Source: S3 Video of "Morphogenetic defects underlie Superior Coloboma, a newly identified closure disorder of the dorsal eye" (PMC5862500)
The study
The authors describe patients with gaps in tissues of the upper (superior) eye. To look for a developmental origin, they study the dorsal side of the embryonic eye, mainly in zebrafish, including a groove they call the superior ocular sulcus (SOS), and blood vessels on the eye surface.

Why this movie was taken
It is part of the basic description of the dorsal eye over time. It is a single-panel, greyscale transmitted-light (DIC) time-lapse of one live zebrafish embryo eye in side view, with no fluorescent marker. Genotype and age at the start are not stated for this movie; it appears to be an untreated, normal embryo. Dorsal (D) is up and ventral (V) down; the lens is labelled. Red arrows mark the lateral edges of the SOS; an asterisk marks the dorsal radial vessel, a blood vessel of the superficial eye vasculature. The clock is hours:minutes, from 00:00 to 01:09, about 1 min per frame over 70 frames. No scale bar.

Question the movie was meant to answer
What, if anything, happens to the shape of the dorsal groove and its edges over time, and what is seen of the vessel in that region?

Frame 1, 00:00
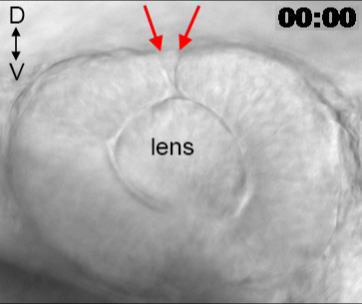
The embryonic eye here is an optic cup: a thick pseudostratified retinal neuroepithelium wrapped around the lens, its elongated progenitors just visible as radial striations. The cup's best-known gap is the ventral optic fissure, which admits vessels and must later fuse. The superior ocular sulcus is a second, dorsal break, transient and present at about one day of development. Opposing BMP and Hedgehog signals give this retina its dorsal and ventral identities (PMC4852494), and the groove's position probably depends on them. In other embryos, venous sprouts grow over the dorsal retina from about 22–23 hours and form the dorsal radial vessel, which drains the ring of vessels around the lens (PMC4406013).

At the start, the sulcus is open. Two smooth retinal margins separate the lobes of the dorsal retina, about one-sixth of a lens width apart at the rim, where the authors' arrows mark them, and converging almost to contact just above the lens. The gap is therefore a wedge across the full width of the retina in this section. One margin looks brighter than the other probably because of DIC shading rather than a tissue difference. The retina and its surround show no obvious pigment, consistent with an early stage, and no vessel can be identified in the groove yet.

The groove could disappear in two ways: its margins could meet and fuse, or they could part as it flattens. Labelled movies from the same study support the second, with the edges parting over about 160 minutes from 22 hours. The movie tests which way the margins move within about an hour, and whether a vessel occupies the groove.

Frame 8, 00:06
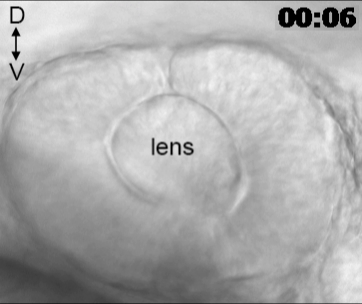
The sulcus stays open over these six minutes. Its two retinal margins keep the same wedge, wide at the outer rim and nearly meeting above the lens, with no measurable narrowing. The lens, both dorsal lobes and the groove shift together, so this is the whole eye drifting, with a slight focus change that sharpens the lens border; it is not the margins moving toward each other. The posture of one margin, which rounds over more clearly at its outer shoulder, could come from the same focus change.

This stability suggests that any closure is slow, as expected if it depends on neuroepithelial cells gradually reshaping, rearranging or adding to the lobes rather than on a rapid contraction. The smooth, separate borders also give no sign yet of the lobes fusing. Whether a basement membrane or loose cells fill the gap cannot be told without a label, and no vessel can be identified there.

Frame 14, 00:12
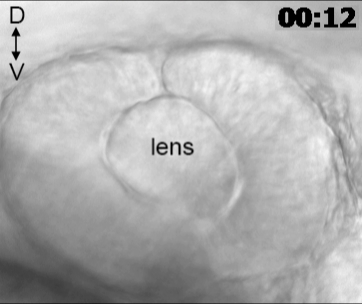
The sulcus is still open and its two lobes have not fused, but the margin of one dorsal lobe now has a more convex face. It bows into the groove at mid-depth and curves away again toward the lens, a posture that builds gradually from the slight shoulder seen at 00:06. This could be a real rounding of the neuroepithelial edge, probably from progenitors reshaping or being added to the lobe. The lens outline also changes shape and sharpness as the eye drifts, though, so a tilted optical section could produce the same curve. The opposite margin moves along with the eye and the wedge is not clearly narrower, so there is no evidence of closure.

Beside the eye, loose strand-like cells, probably periocular mesenchyme, become easier to make out against the smooth retinal border. Their pattern shifts with focus, so migration cannot be claimed. No vessel is identifiable in the groove.

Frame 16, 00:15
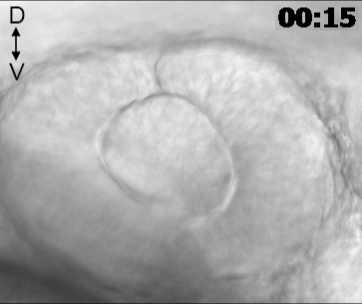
The convex face on one lobe has persisted and become somewhat deeper over three more minutes, through further drift of the eye. It is therefore more than frame-to-frame flicker, and fits neuroepithelial cells rounding the lobe edge, though a gradually tilting optical section could still produce it. That margin stays a crisp, continuous border from the outer rim almost to the lens, so the lobes have not fused along the sulcus.

The bulge does not bring the lobes together. At mid-depth the margins stay about a tenth of a lens width apart, as they were at the start, and the gap nearer the lens is unchanged too. The opposite margin has become fainter, and the lens outline has shifted in shape and contrast as well, so a focus change is under way and small movements could be missed. Nothing here amounts to approach or closure.

No tube or moving blood cells mark a vessel in the groove, although a thin unperfused sprout could go unseen without a label.

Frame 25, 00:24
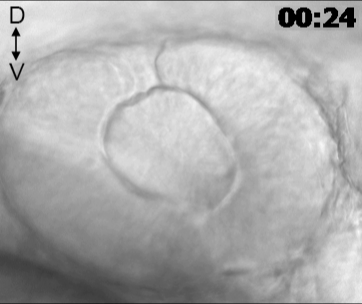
The sulcus has not fused: one dorsal lobe still meets it with a crisp, convex margin, now traceable from the outer rim to the lens. The bulge has lasted since about 00:12, which favours a real curvature of the neuroepithelial edge over flicker, but it has not clearly grown since 00:15, so any reshaping is slow.

The opposite lobe has changed more in appearance. Curved contours, bowed toward the groove, become distinct in it from about 00:18. They may be the lobe's rounded edge cut obliquely, or rows of elongated progenitors fanning around that edge. They keep their distance from the crisp margin, about a fifth and a third of a lens width, so they are neither advancing into the groove nor retreating. The lens border also sharpens and gains a small step beneath this lobe, so a shifting focal plane probably contributes to their appearance.

The pale face nearest the crisp margin is no closer than before. However, if one of the contours is the true opposite margin, the groove is wider than the wedge suggested, and its full width cannot be judged reliably here. No vessel or circulating cells are identifiable.

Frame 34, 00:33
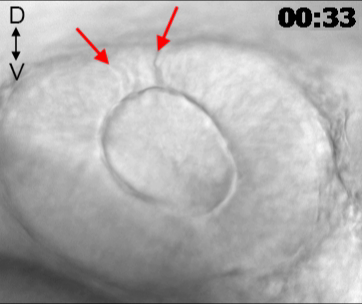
The sulcus is still an open groove, and it is broader than I had judged. The authors' arrows, present from 00:30, mark its lateral edges at the crisp convex margin and at the outermost of the curved contours on the other side, about two-fifths of a lens width apart near the rim, against one-sixth for the arrows at the start. This corrects my 00:24 reading: by their marking the inner contours lie within the sulcus rather than inside the opposite lobe. They may be sloping retinal surfaces at other depths, or cells or matrix lining the groove.

The arrows imply that the edges part. Over these nine minutes they do not approach each other: at mid-depth the outer contour lies a third of a lens width from the crisp margin or slightly more throughout, and the possible gain is too small to separate from drift in focus. The once-smooth bulge becomes a sharper bend, and its deep part blurs into a band by the lens. The step in the lens border smooths out over the same interval, so a shifting optical section could explain this as well as neuroepithelial reshaping. No vessel is identifiable; one of the contours could belong to a sprout, but nothing shows a lumen or flow.

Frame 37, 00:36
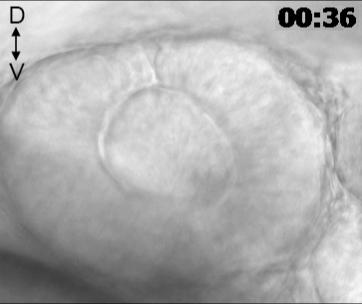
The sulcus remains open, and its three-dimensional form now explains much of the earlier confusion. Between 00:33 and 00:34 the narrow wedge returns at once: one straight margin and one convex margin converge just above the lens. The lens border changes from sharp to pale in the same minute, so this is a jump in focal plane; neuroepithelial lobes could not reshape this fast. The groove is therefore probably a cleft with sloping walls, broad at one depth and narrow at another.

This means that much of the widening and contour change I followed up to 00:33 was probably drift through depth, not remodelling. The convex face persists after the jump, which supports a real curve in that lobe's edge.

From 00:34 to 00:36 the wedge holds its width and its margins stay separate, so neither closure nor fusion is seen. No lumen or moving blood cells identify a vessel in it.

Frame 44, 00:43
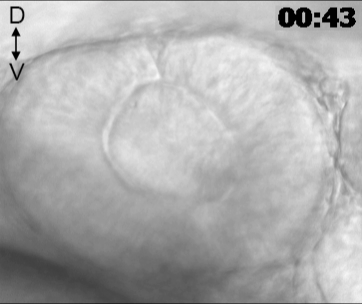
The sulcus stays open, and its two retinal lobes remain unfused: their margins still form a V that is wide at the outer rim and meets just above the lens. The straight margin barely changes, but the opposite margin loses its convex face and runs nearly straight by 00:43. The lens border fades on that same side and the periocular strands sharpen, so the optical section has probably moved again. This weakens my 00:36 view that the bulge was a real curve of the whole lobe edge; it may exist only at some depths of a sloping cleft wall.

Greyer material becomes apparent in the mouth of the groove from about 00:40. It could be surface mesenchyme, a vessel sprout or simply out-of-focus retinal wall, and no lumen or moving blood cells identify it as the dorsal radial vessel. The radial striations in the adjoining lobe remain, showing that its elongated progenitors keep their epithelial order beside the gap.

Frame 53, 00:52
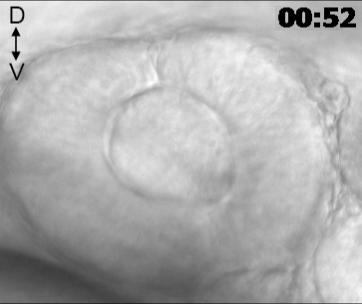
The two retinal lobes stay unfused, and the sulcus has not narrowed. Near the rim its walls remain about an eighth of a lens width apart, and lower down the gap is also the same as at 00:43. What changes is the look of one wall and of the groove's contents. The straight margin holds until about 00:46, then breaks into parallel bright stripes, and the pale area around its foot on the lens is broader than at 00:36. The curved contours farther back in that lobe keep their distance from the opposite margin. Neuroepithelial cells reshaping at the foot of the lobe could do this. The lens outline becomes sharper and more complete over the same minutes, however, so a new level through sloping walls is the likelier cause.

Fine strands now cross the mouth of the groove. One oblique strand reaches past the retinal rim from about 00:44 to the end of this interval, and grey material extends to mid-depth by about 00:49, then thins again. This makes a surface cell or vessel sprout entering the groove somewhat more plausible than at 00:43, though folded retinal wall remains possible and no lumen or flow is visible.

Among the periocular mesenchyme, a rounded cell-like outline becomes distinct, clearest from about 00:47, but its identity is unknown.

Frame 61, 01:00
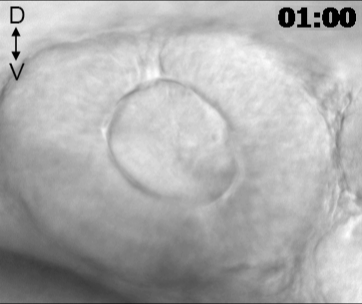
The sulcus persists, and one lobe regains a crisp, convex margin from near the rim to the lens, clearest around 00:57–00:58. The pale area between it and the curved contours opposite is now about as broad just above the lens as at 00:33, slightly broader than at 00:52. The contours also stand where they did then, about a fifth and a third of a lens width from the crisp margin. Edges that were parting or meeting at a steady rate should have shifted over these 27 minutes, so at this level the lobes have held their positions.

The lens outline sharpens, its interior shows more structure, and the rounded periocular outline fades, so the section is probably passing back to a level like that before the 00:34 jump. The return of the convex face also strengthens the idea that the bulge is a stable feature of the lobe at certain depths.

Fine strands still run from the rim toward the lens within the groove. Material that looked grey at mid-depth around 00:49 is pale by 00:55, so there is no steady inward advance that would show a growing sprout. The strands could be cells, a vessel sprout or oblique retinal wall. No lumen or blood cells are visible, so the dorsal radial vessel remains unidentified.

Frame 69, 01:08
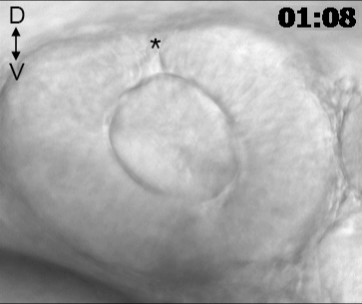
The authors' asterisk, present from 01:05, places the dorsal radial vessel in the sulcus between the two retinal lobes, just dorsal to the lens. This updates my 01:00 note that the vessel was unidentified, and makes it more likely that some of the fine strands I followed belong to it. A darker, beaded band also slopes from beneath the asterisk toward the lens, along the side of the groove opposite the crisp margin. It could be part of the sprout or the neighbouring retinal wall. The identification is the authors': I see no clear paired walls, lumen or moving blood cells, so neither growth nor perfusion can be judged. In another movie of this study, with labelled endothelium from 24 hours, vascular cells at the rim extend through the groove almost to the lens in about 40 minutes, so entry within an hour is plausible.

The pale space beside the vessel becomes a small triangle resting on the lens, its apex beneath the asterisk and its base about a quarter narrower than at 01:00. One lobe keeps its curved margin near the lens, but its outer part fades by 01:07–01:08, as does the outermost contour opposite. The nearest contour keeps its distance from that margin, and detail inside the lens fades too, so a change of optical depth is likelier than the lobes meeting.

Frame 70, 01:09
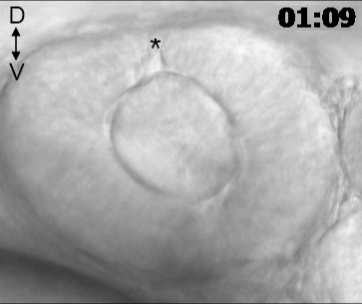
The movie ends with the sulcus still present next to the lens, and this last minute brings no real change in its shape. The triangular space between the two retinal lobes keeps its width, and the nearest curved contour stays the same distance from the opposite margin. One lobe's convex margin is still crisp from the asterisk down to the lens. A slight change in contrast along the dorsal lens border is enough to explain the small differences, so the lobes are neither meeting nor parting measurably.

The authors' dorsal radial vessel still shows no lumen or moving blood cells that I can identify.

Over the 69 minutes, the cleft's appearance changes with focus, but where the same borders can be followed, from about 00:18 on, they neither approach nor separate steadily. There is no fusion. The authors' arrows, wider at 00:30 than at the start, suggest that the edges part instead, and other movies of this study show the groove becoming wider and shallower over about 160 minutes without fusing. Such flattening is probably the way the sulcus is lost, but it is too slow, or too confounded by depth, to be measured here.

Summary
The dorsal retina is a pseudostratified neuroepithelium wrapped around the lens and divided by the superior ocular sulcus, a transient groove. Opposing BMP and Hedgehog signals give the retina its dorsal and ventral identities (PMC4852494), and venous sprouts over the dorsal retina form the dorsal radial vessel from about 22–23 hours (PMC4406013). Here, at 00:00, two smooth margins form a wedge converging just above the lens. One margin becomes convex from about 00:12 without narrowing the gap, and curved contours appear opposite it from about 00:18. The authors' arrows mark edges two-fifths of a lens width apart at 00:30, against one-sixth at the start. The narrow wedge returns between 00:33 and 00:34, too abruptly for tissue remodelling, so the groove is probably a cleft with sloping walls sampled at changing depths. Its walls keep their spacing to 00:52 while strands cross its mouth. The convex margin and contours are sharp again by 01:00, spaced as before, and a small triangular space remains at 01:09, with the vessel labelled from 01:05. Radial striations persist in the adjoining retina, so the progenitors keep their epithelial order. I see no fusion.

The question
The movie answers this partly. The groove persists from 00:00 to 01:09 and its margins do not fuse. The authors' wider arrows at 00:30 suggest that the edges part and the groove flattens. Other movies of this study show exactly this in labelled eyes, where over about 160 minutes from 22 hours the edges move apart and the floor becomes shallower. Here the widening cannot be confirmed: the arrows mark different borders at the two times, focus changes (especially at 00:33–00:34), and the contours stay about a fifth and a third of a lens width from the convex margin from 00:18 until about 01:06. The authors' asterisk places the dorsal radial vessel in the groove from 01:05. Grey material and fine strands at its mouth from about 00:40–00:44 may belong to it, but they show no steady advance, lumen or blood cells. Its arrival, growth and perfusion therefore remain unresolved, although labelled endothelium in another of the study's movies passes from the rim almost to the lens in about 40 minutes.

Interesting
1. The two lobes differ: one repeatedly shows a convex margin (00:15, 01:00, 01:09), while the other is straight or breaks into contours. Nasal and temporal progenitors might shape their edges differently. Confidence is low to moderate, because oblique sectioning could produce this. Membrane-labelled confocal stacks in several embryos would test it.

2. Curved contours lie beside or within the groove from about 00:18, faint while the wedge is in focus and sharp again by 01:00, always at the same distance from the convex margin. That stability suggests fixed retinal walls at other depths more than cells migrating in, though matrix or stationary cells remain possible. I am fairly sure of their persistence but unsure what they are. Laminin staining and live imaging of endothelial and neural crest reporters together would separate these possibilities.

3. A rounded outline appears among the periocular mesenchyme from about 00:42, is clearest at 00:47–00:52 and fades by 01:00. It could be a dividing or migrating cell, or a structure passing through focus. Confidence is low. Nuclear and neural crest reporters followed in three dimensions would show its identity and fate.

